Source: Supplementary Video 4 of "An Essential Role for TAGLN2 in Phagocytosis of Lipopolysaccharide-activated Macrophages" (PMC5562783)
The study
The authors compare macrophages from wild-type and TAGLN2-deficient mice, resting or activated with lipopolysaccharide (LPS), and test what TAGLN2 does in phagocytosis, actin dynamics and defence against bacteria.

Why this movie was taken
It is one of four matched movies (wild-type or TAGLN2-/-, without or with LPS). Here, peritoneal macrophages from TAGLN2-/- mice were stimulated with LPS (1 μg/mL) for 24 h, and live E. coli expressing GFP (2 × 10^6) were added just before confocal imaging. Left panel: GFP fluorescence, reporting the bacteria (green is pseudo-coloured). Right panel: a grey transmitted-light view, apparently of the same field; the macrophages carry no fluorescent label. The caption states one image every 10 s for 15 min, but the printed clock runs from 0 to about 29 min 54 s; this mismatch is unexplained. No scale bar is visible in the frames supplied.

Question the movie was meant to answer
How do LPS-activated macrophages lacking TAGLN2 behave towards live bacteria, and do they take any up during the recording?

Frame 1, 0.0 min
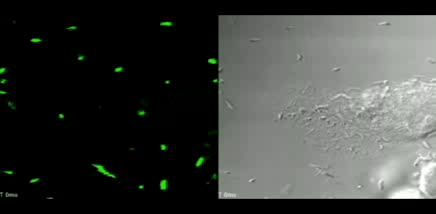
The system is an encounter between LPS-activated macrophages lacking TAGLN2 and live E. coli, at the point where contact is only beginning. One macrophage is spread thinly on the substrate, thick and granular toward its body and tapering to a flat, ruffled margin. Rounder, taller cells sit beside it.

In macrophages generally, receptors such as scavenger receptors, or Fc and complement receptors if the bacteria are opsonised, bind the microbe. Local actin assembly then pushes membrane around it, and the closed phagosome matures by fusing with lysosomes. TAGLN2 binds and stabilises actin filaments in other work, so its loss could weaken spreading, capture or engulfment. A day of LPS normally primes macrophages, and this movie asks what they can still do without the protein.

At time zero most GFP-bearing bacteria, single rods and a small cluster, lie on open substrate away from the cell. A few coincide with the macrophage: one at the tip of its tapered margin, one over its body and others along its edges. A single optical view cannot say whether these are above, beneath, attached to or inside the cell. The bacteria were added just beforehand, so surface contact is likelier, but uptake is not yet shown. Capture would appear as a bacterium that stops drifting independently and moves with the cell.

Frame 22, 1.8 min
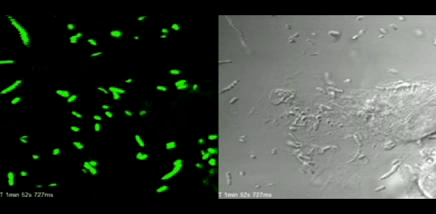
The TAGLN2-deficient macrophage is collecting bacteria on its thin, ruffled margin: binding is under way, so this early step does not strictly require TAGLN2. The bacterium over the cell at time zero has stayed almost in place throughout, and more arrive beside it from about 0.6 min. By 1.2 min a group of rods lies across the margin, most keeping their positions and orientations to 1.8 min, while many bacteria off the cell change places between images. Receptor binding probably tethers them, but settling and non-specific sticking also contribute, since at least one rod beyond the cell is equally still.

The margin itself is remodelling. Ruffles gather at its tip around a pair of bacteria and now form a ring-like fold, probably actin-driven. This could be an early phagocytic cup or simply a curled ruffle; closure is not shown, and the bound bacteria remain brightly fluorescent. The long zigzag streaks are probably moving bacteria smeared by line scanning rather than filamentous cells.

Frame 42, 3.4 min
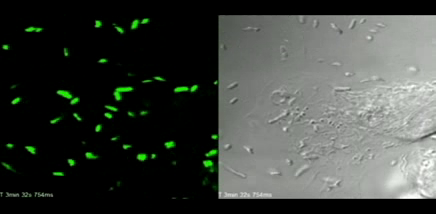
The macrophage is holding bacteria, drawing one slightly inward, and some of its attachments are reversible. One rod beside the lower margin swings from steep to nearly flat between 1.8 and 2.6 min, then is gone by 2.8 min. It was probably tethered at one end and broke free, since a newly ingested bacterium should still fluoresce nearby. A newcomer near the tip settles by 2.3 min and stays. Binding therefore combines gain and loss, and bacterial motility probably helps strain weak contacts.

Firmer contacts persist: the pair at the tip, the V-shaped pair and two dimmer rods farther back hardly shift, although one arm of the V pivots by 3.4 min. A thin rod on the lamella moves about half its own length toward the cell body, while a rod off the cell stays fixed. By 3.4 min the lower arm of the V keeps its GFP but has lost its rod outline in transmitted light, whereas the upper arm at the cell edge stays crisp. Cytoplasm around or over a bacterium would weaken its contrast in this way, so this one has probably begun to sink into or under the lamella. Ruffles keep rearranging, and the tip fold persists as a ring around its bacteria without visible closure.

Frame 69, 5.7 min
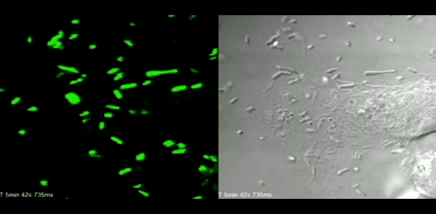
The macrophage now gives its best evidence of engulfment: the pair at the margin tip is compacted into one body. The larger rod appears to fold toward its neighbour by 3.9 min, the two merge by 4.2 min, and at 4.5 min they form a notched, rounded mass. By 4.9 min this is a smooth oval. The ring-like fold shrinks into a small, indistinct fold over the same minute, making a long-lived curled ruffle less likely. From about 5 min the oval's outline fades in transmitted light while its GFP stays bright.

Probably the cup tightened, actin-driven, and packed both bacteria into one vacuole. Several other bound bacteria, including the thin rod and the lower arm of the V, also show bright GFP with almost no outline against the lamella by about 5 min. A rod on bare substrate keeps a sharp outline, as does the V's upper arm at the cell edge, so a general loss of contrast is unlikely. The bacteria have probably become surrounded by cytoplasm or covered by the lamella. In other work, macrophage lamellipodia slid under or around E. coli within tens of seconds (PMC3791455). A bacterium pinned beneath the cell would look similar, so sealed uptake is not proven. If it is uptake, TAGLN2 is dispensable for this step.

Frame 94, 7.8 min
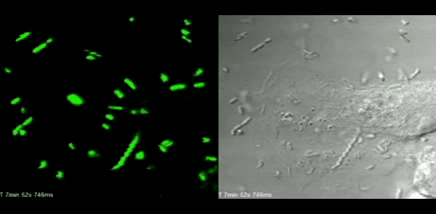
The macrophage appears to be starting to draw its bound bacteria inward. The compacted oval keeps its shape and GFP signal but creeps steadily toward the cell body, by less than its own width over two minutes. The thin rod and two short rods behind it shift the same way, the lowest also rotating, while a stationary rod just off the cell and two bodies beside the lower margin hold position. Stage drift or random motion therefore explains this poorly. Probably actin retrograde flow, or slow retraction of the margin, is dragging the cargo along. Either could carry surface-bound and enclosed bacteria alike, so this supports firm coupling to the cell, not proven uptake, and such coupling does not strictly require TAGLN2.

At the upper edge, a rod arrives by about 6.4 min and pivots while staying nearby, suggesting a one-ended tether. Small ring-like vesicles dot the margin, mostly without GFP, so they are probably endosomes or macropinosomes rather than bacteria-filled phagosomes. Bright GFP gives no sign of killing yet.

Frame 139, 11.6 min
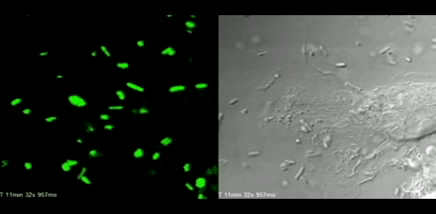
The macrophage keeps drawing the oval slowly inward, at no more than about the pace of the previous minutes and by less than a fifth of its length, while a rod off the cell barely shifts. Its other bound bacteria do not follow as a group. The thin rod stays almost still, the upper short rod slides toward the margin tip, and the lower one moves toward the cell body as it turns flat. Separate local membrane movements, probably actin-linked, fit better than one pull shared by the whole lamella.

These long-held bodies keep bright GFP but show little or no outline in transmitted light, while newly arriving bacteria that cross the same lamella are sharply outlined. This supports bacteria lying within or beneath the lamella rather than on its upper surface. The unchanged GFP shows no obvious digestion.

From about 9 min, the rounder neighbour carries a large, rounded GFP body that stays put. It could be several bacteria packed into a vacuole or a clump on its surface. Between the two cells, the macrophage's lower margin throws up larger, wavy folds, so vigorous ruffling, presumably actin-driven, remains possible without TAGLN2. At the upper edge, rods keep pivoting or being replaced, so loose attachment continues.

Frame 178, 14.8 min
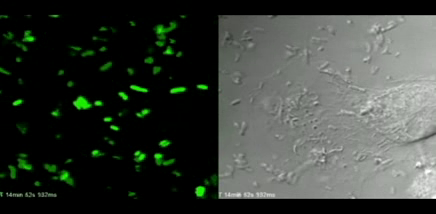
The macrophage's best candidate for engulfment has lost its smooth, sealed look. The oval at the tip grows a bump by 13.2 min, carries a rod-like projection at 13.7 min, then stays lumpy and lobed, and from about 14 min it moves inward. Probably a new bacterium joined or overlies the mass, though bacteria already packed there may be shifting. A growing surface clump is therefore again possible, and GFP still shows no obvious digestion.

The thin rod shows that a bacterium may come back out. For many minutes it glowed without an outline; around 14.0 min its GFP fades within about 20 s, and a crisp rod with little GFP appears at the same place. It has probably risen from the lamella toward the upper surface and left the confocal plane. Chance replacement is possible, but simple detachment fits poorly. Such bacteria were probably not all sealed in phagosomes.

The tip throws up thick, curling folds from 12.6 min, so presumably actin-driven ruffling remains vigorous. The small vesicles beside it were already there in the first minutes and need not be new macropinosomes. The two short rods now both creep toward the cell body while the off-cell rod shifts less. The sudden crowd of dim bacteria at the end is image blending, not growth.

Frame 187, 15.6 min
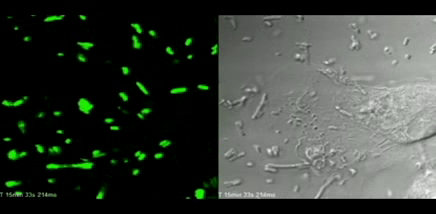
The macrophage touches a long, straight strand lying among the surrounding bacteria. One end meets the curled folds of the margin, and GFP is concentrated at the other by 14.9 min. The strand swings sideways by 15.3 min and is still extended at 15.6 min. It has the width of the surrounding rods and carries GFP in parts of its length, so a filamentous E. coli or chain of cells, partly outside the confocal plane, fits better than a macrophage process. A membrane strand holding bacteria remains possible, and its persistence argues against scan smear. Contact is clear; capture is not shown.

The folds at its base coil into a rosette with a mostly GFP-free ring, more like a forming macropinosome than a bacteria-filled cup, so the lamella remains active without TAGLN2.

The GFP mass becomes more compact, then lengthens, while edging toward the cell body. Its outline stays faint in transmitted light. The lower short rod now becomes better outlined, so it is probably rising toward the cell surface. A rod at the upper edge pivots.

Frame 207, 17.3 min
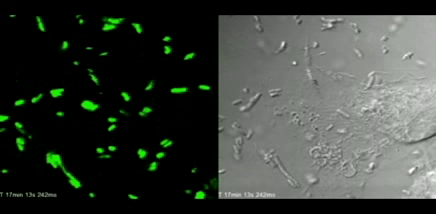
The long strand comes free of the macrophage, supporting a filamentous E. coli or a chain of cells. Its end at the folds comes away by 15.8 min, when GFP runs along most of its length. By 16.4 min it lies clear of the cell, swinging about its far end, which hardly moves and is probably stuck to the substrate or to clustered bacteria. It was touching the macrophage without being captured. In other work, macrophages given filamentous and rod-shaped E. coli together engulfed rods preferentially (PMC11410268). Its dimming at 16.7 min reverses, so it is probably leaving focus.

The macrophage keeps ruffling without TAGLN2. The rosette spreads into loops and ring-like folds, and a rounded loop appears beside it by 16.7 min, mostly without GFP, suggesting macropinocytic-type ruffling. A few short rods collect and exchange at the rosette, but enclosure is not shown.

Among the held bacteria, the lower short rod turns from flat to steep and is now a crisp rod in transmitted light, as if it has come loose near the upper surface. The upper short rod stays without an outline. The GFP mass regains a smooth oval by 15.8 min and creeps on toward the cell body, with no lasting growth or dimming. Vacuole and clump both remain possible.

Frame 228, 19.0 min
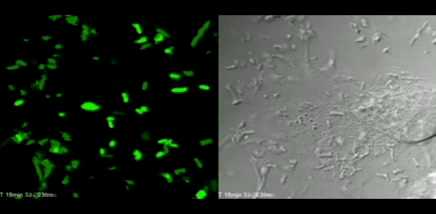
The macrophage still folds its lower margin without TAGLN2, now around a plausible early cup. Beside the loosening rosette, a ring-like fold takes shape by 17.6 min and remains recognisable through 18.8 min, with a bright bacterium overlapping it. Actin-driven membrane may be rising around this bacterium, but the ring is much wider than its cargo and does not visibly close, so a ruffle or macropinocytic cup remains possible.

The bound bacteria behave differently according to how well they are outlined. The two that are crisp in transmitted light are mobile: a dim-GFP rod, where the thin rod was lost, slides toward the tip while turning flatter, and the lower short rod turns upright against its neighbour. The oval and the upper short rod, which show little outline, shift only slightly. Bacteria that have come up to the surface are probably held by loose tethers, while those within or beneath the lamella are held more firmly.

The long strand carries GFP mainly at its ends at 17.6 and 18.1 min, probably because its middle lies outside the confocal plane. The dim crowd at 19.0 min is image blending, not bacterial growth.

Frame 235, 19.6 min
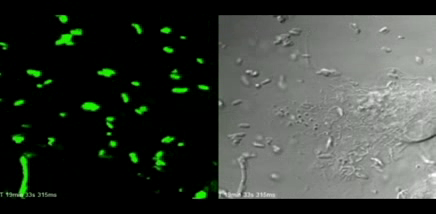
The macrophage does not close its candidate cup in view. The ring-like fold on its lower margin is still recognisable at 19.1 min, but by 19.4 min it has merged into a looser rosette of radiating folds. The bright bacterium there turns and shifts only slightly. A transient ruffle now fits better than a completed phagocytic cup, though uptake out of focus cannot be excluded. Ruffling, presumably actin-driven, continues without TAGLN2.

Attachments remain individual. The two short rods separate by the end of this interval while the oval and a dim rod near the margin tip hold still, which suggests separate tethers rather than delivery together to the cell body. The oval's unchanged GFP shows no obvious digestion. A clump also appears at the upper margin, too recently to call it bound.

The long strand, away from the cell, again carries GFP along most of its visible length, which fits a filamentous E. coli or a chain of cells. The crowd at 19.0 min clears within seconds, supporting image blending.

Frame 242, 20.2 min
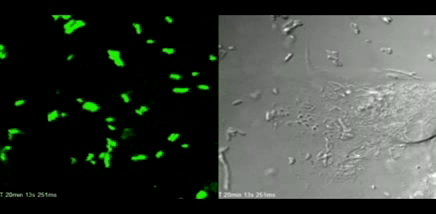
Most bacteria now gathering at the macrophage's edges are visitors, while a few contacts hold. The clump at the upper margin shifts and changes shape by 19.8 min, and a clump lies off the cell at 20.2 min, so it was not firmly bound. A rod along that edge holds from about 19.8 min. By 20.2 min, several rods collect near the lower margin and a brighter group reaches the dim rod at the tip. These arrivals are too recent to count as capture.

The oval keeps its place and GFP signal, while the lower short rod turns flatter by 19.8 min without travelling inward. The rosette keeps rearranging with no visible closure, so presumably actin-driven ruffling continues without TAGLN2 but does not visibly produce uptake here.

The long strand drifts farther from the cell and carries GFP mainly near one end, with the rest probably outside the confocal plane; its free drifting still fits a filamentous E. coli or chain of cells.

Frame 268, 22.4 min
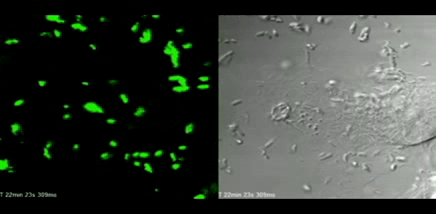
The macrophage builds a new cup-like fold at the tip of its margin. The brighter group that reached the tip has left by 20.5 min, but the dim rod stays. Around it, loose folds thicken by 20.9 min, round up by 21.6 min and form a distinct ring by 22.4 min. Two small GFP bodies now lie within its outline. Actin-driven membrane may be rising around them. The ring is far wider than these bacteria, so macropinocytic ruffling is also possible, and closure is not shown. Meanwhile the lower rosette flattens, so ruffling without TAGLN2 is local and shifting.

The lower short rod, which had become crisp and loose, disappears by about 20.5 min, while its unoutlined upper neighbour stays. Loss of the surface-exposed rod and retention of the hidden one fit a weaker hold on bacteria that come back up.

A row of rods at the lower margin holds for about two minutes, so some recent arrivals are now bound. The large clump at the upper edge is too new to judge. The oval stays bright and nearly in place; its late pointed end may be a bacterium joining or leaving.

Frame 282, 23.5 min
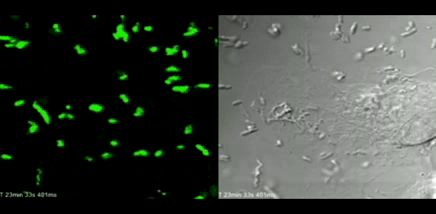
The macrophage's newest cup crumples around its bacteria. The ring at its tip loses its round outline from about 22.8 min, and by 23.5 min it is narrower and irregular, with a thick fold across it and folds spreading from its base. A second GFP body joins the lower one within the ring's outline at 22.5 min and all of them stay inside. Ruffling without TAGLN2 stays fast, presumably driven by actin turnover. A collapsing ruffle and a tightening phagocytic cup would look alike here, so uptake is possible but unproven.

The oval changes for good rather than briefly. As its pointed end disappears it shrinks, within about a minute, to about three-quarters of its earlier area, and it stays shorter, smooth and bright. A bacterium probably left the mass, though closer packing is possible. Loss of a member would mean the mass was not fully sealed. The oval also moves slightly toward the cell body.

The large clump at the upper edge leaves quickly. Along the lower margin, several rods depart while the joined pair and their neighbours hold. A long GFP-bearing rod or chain lies against the tip folds at 23.5 min; this could be capture, chance contact or scan smear. Digestion remains unseen.

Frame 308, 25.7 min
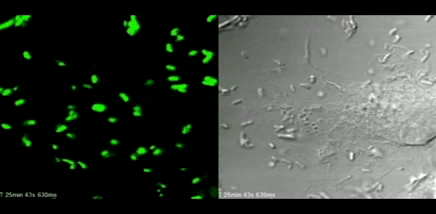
The macrophage's tip fold collapses onto the bacteria it surrounded, and they are drawn together as it does so. The loop tightens into a knot by 24.0-24.3 min, then flattens into small, irregular folds. The GFP bodies inside come together: the lower two merge into a bent mass, the single one gains a neighbour by 24.6 min, and the group becomes a compact cluster. A larger group touches at 25.0 min and soon leaves, but the cluster stays. By 25.2-25.7 min it glows without clearly matching rods in transmitted light. Fold collapse, compaction and fading outlines repeat the order seen when the oval formed, so this is a second candidate engulfment without TAGLN2. Adhesion between bacteria on a subsiding ruffle remains possible; no closed cup is visible.

The oval slides inward by about a fifth of its length, and the tip cluster moves inward too, while a rod off the cell stays put. Margin retraction or membrane flow probably carries both. The GFP-free vesicles beside them were present from the first minutes, so they are not clearly a product of this ruffle.

A thin, mostly GFP-free strand appears at the upper margin by 24.3 min, perhaps a macrophage protrusion, and is much shorter by 25.7 min. The oval remains bright, without visible digestion.

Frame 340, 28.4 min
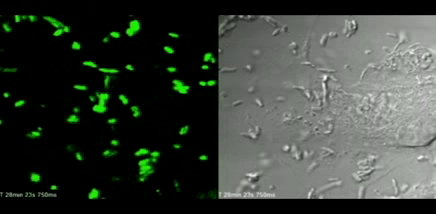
The macrophage shifts its strongest ruffling from the margin tip to its upper edge. An arched fold is up by 25.8-26.1 min, encloses a rounded patch by 26.6 min and then crumples into the convoluted rosette seen at 28.4 min. Building it within tens of seconds probably requires fast actin assembly, so TAGLN2 is not essential for that. Only a few rods overlap the fold, which is much wider than they are, so macropinocytic-type ruffling fits better than phagocytosis.

Retention remains selective. At the tip, a body that had come to lie below the cluster leaves, while the compact mass and small rod beside it stay. The mass still glows where no clear rod outline remains in transmitted light, as expected if it is now within or beneath the lamella. Rods begin crossing and touching the oval from about 26.8 min, none staying, before a standing rod and several others pile against it at 28.4 min. A large clump also reaches the lower margin. Both contacts are too recent to count as capture.

The mostly GFP-free strand at the upper margin is still present, so it is a lasting structure, perhaps a protrusion or retraction fibre. The oval barely moves further, and digestion remains unseen.

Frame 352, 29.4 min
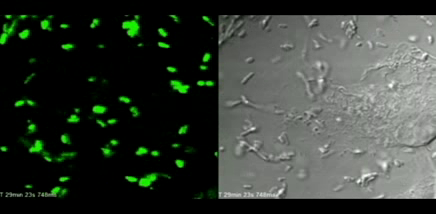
The macrophage loses its newest bacteria while keeping its long-held ones, so its attachments differ in strength. The pile against the oval is gone by 28.6 min, leaving the oval smooth, bright and in place. The large clump at the lower margin lasts until about 29.1 min, then shifts away from the cell and changes shape, while the two rods it touched stay put. The compact tip mass and its small neighbour also hold. Receptor-bound or partly enclosed bacteria probably resist detachment better than clumps joined mainly to one another.

At the upper edge, rod-like bodies carry little GFP by 29.4 min. Their blur suggests bacteria lifted out of the confocal plane, though membrane processes are possible; GFP loss by killing is not needed. A thin, mostly GFP-free strand now stretches from near the tip to two rods, too recently to count as capture.

The upper rosette loosens and flattens without visible closure, consistent with transient ruffling. The held bacteria make no clear further inward movement, and digestion remains unseen.

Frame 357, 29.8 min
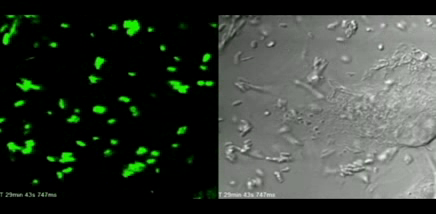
The macrophage ends the recording still holding the same few bacteria, while motile or loosely attached ones keep exchanging around it. The oval, the compact tip mass and its small neighbour stay fixed and bright, but the bent rod beside the oval is gone by 29.6 min. The strand from the tip holds until about 29.7 min, then is no longer there. A similar strand ending in a bacterial clump appears farther up, so the link probably came loose and swung away, though a newly arrived strand is possible.

At the upper edge, bodies that carried little GFP become sharp and bright from 29.6 min, supporting the out-of-focus reading over killing. One straight process there stays nearly GFP-free and may be membrane.

The upper rosette changes little, without visible closure. This LPS-activated macrophage therefore ruffles and retains bacteria without TAGLN2, but uptake remains possible rather than demonstrated. Whether these steps are weakened requires the wild-type movie.

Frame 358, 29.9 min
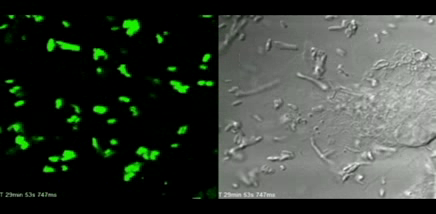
The macrophage ends the recording still holding its oval, bright and in place, along with the compact tip mass and the pair at its lower margin, while weaker contacts keep changing. The small neighbour of the tip mass gives way to a curved GFP body within ten seconds, so it was either loosely tethered or replaced.

At the upper edge, the straight process is clearly outlined but remains nearly GFP-free beside bright bacteria. This does not exclude a bacterium just above the confocal plane, because earlier a crisp rod with little GFP stayed over the lamella for minutes; membrane or a bacterium lacking GFP also fits. Farther out, the strand swings with GFP only near its bacteria-bearing end, while a separate long rod carries GFP along its length. Membrane strands and elongated E. coli may therefore coexist.

A branched body newly touches the lower margin, too late to judge as capture. The upper rosette barely changes. Without TAGLN2, retention and slow inward creep have been shown; cup closure and digestion have not.

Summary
Macrophages tether bacteria through surface receptors, surround them with actin-driven membrane and mature the closed phagosome. This LPS-activated, TAGLN2-deficient macrophage visibly tethers bacteria and ruffles. Bacteria gather on its thin margin by 1.2–1.8 min. By about 3.4–6 min several keep bright GFP but lose most of their outline in transmitted light, as if cytoplasm now surrounds or covers them; rods on bare substrate stay crisp. At 3.9–4.9 min two bacteria compact into an oval as a ring-like fold collapses. A second tip fold (20.9–24.3 min) collapses around bacteria and leaves a compact, poorly outlined mass by 25–28.5 min. Wide folds at the lower margin (17.6–19.4 min) and upper edge (25.8–29.4 min) look more macropinocytic.

The hold is not always permanent. Two hidden rods reappear with crisp outlines, at about 14 and 15–17 min, and are lost by about 19 and 20.5 min. The oval is lumpy at 13.2–14.8 min and loses about a quarter of its area at 22.4–23.5 min. Between 4.9 and 29.2 min it creeps toward the cell body by about one and a half of its lengths, relative to a rod off the cell.

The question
Without TAGLN2, the macrophage clearly binds live bacteria, retains some for nearly 30 min and keeps ruffling. Uptake of some is probable but unproven. The best evidence is lost outlines with persistent GFP, two fold-and-compact sequences (3.9–4.9 and 22.4–25.7 min) and inward creep. Against certainty, bacteria pinned beneath the lamella would look similar, some come back out, no cup closure is visible and GFP shows no obvious digestion. In the matched wild-type LPS movie, one cell gathers dozens of bacteria, with a steadily held GFP area about five times larger at the end, and its packed tip also loses outline contrast. That fits weaker capture without TAGLN2, and other work reports reduced phagocytosis in knockout macrophages (PMC8060441), but one cell per condition cannot establish a defect.

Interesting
1. Outline seems to predict fate. The oval, the upper short rod and the lower arm of the V stay to the end with faint or absent outlines; two rods that regain theirs leave. The sample is small, and the oval's own outline partly returns after about 24 min. Outside-only antibody staining and z-stacks would separate inside, beneath and above.

2. Margin cargo moves inward together: from 15 to 26 min the oval and the tip bacteria travel similar distances, while bodies farther back move much less. This suggests margin retraction or membrane flow rather than vacuole-by-vacuole transport; an actin reporter would test it. A GFP rod over the thick body is present from time zero and two others from the first minutes, all to the end; a LAMP1 or pH reporter could show whether they are inside.

3. Ruffling persists without TAGLN2. In other work TAGLN2 blocks Arp2/3-driven branching (PMC8060441), so its loss need not suppress ruffles and might favour them over productive cups; this is a guess. The GFP-free vesicles at the tip were there from the start, so they are weak evidence for macropinocytosis. Fluorescent dextran uptake, with and without EIPA and against wild-type cells, would test it.

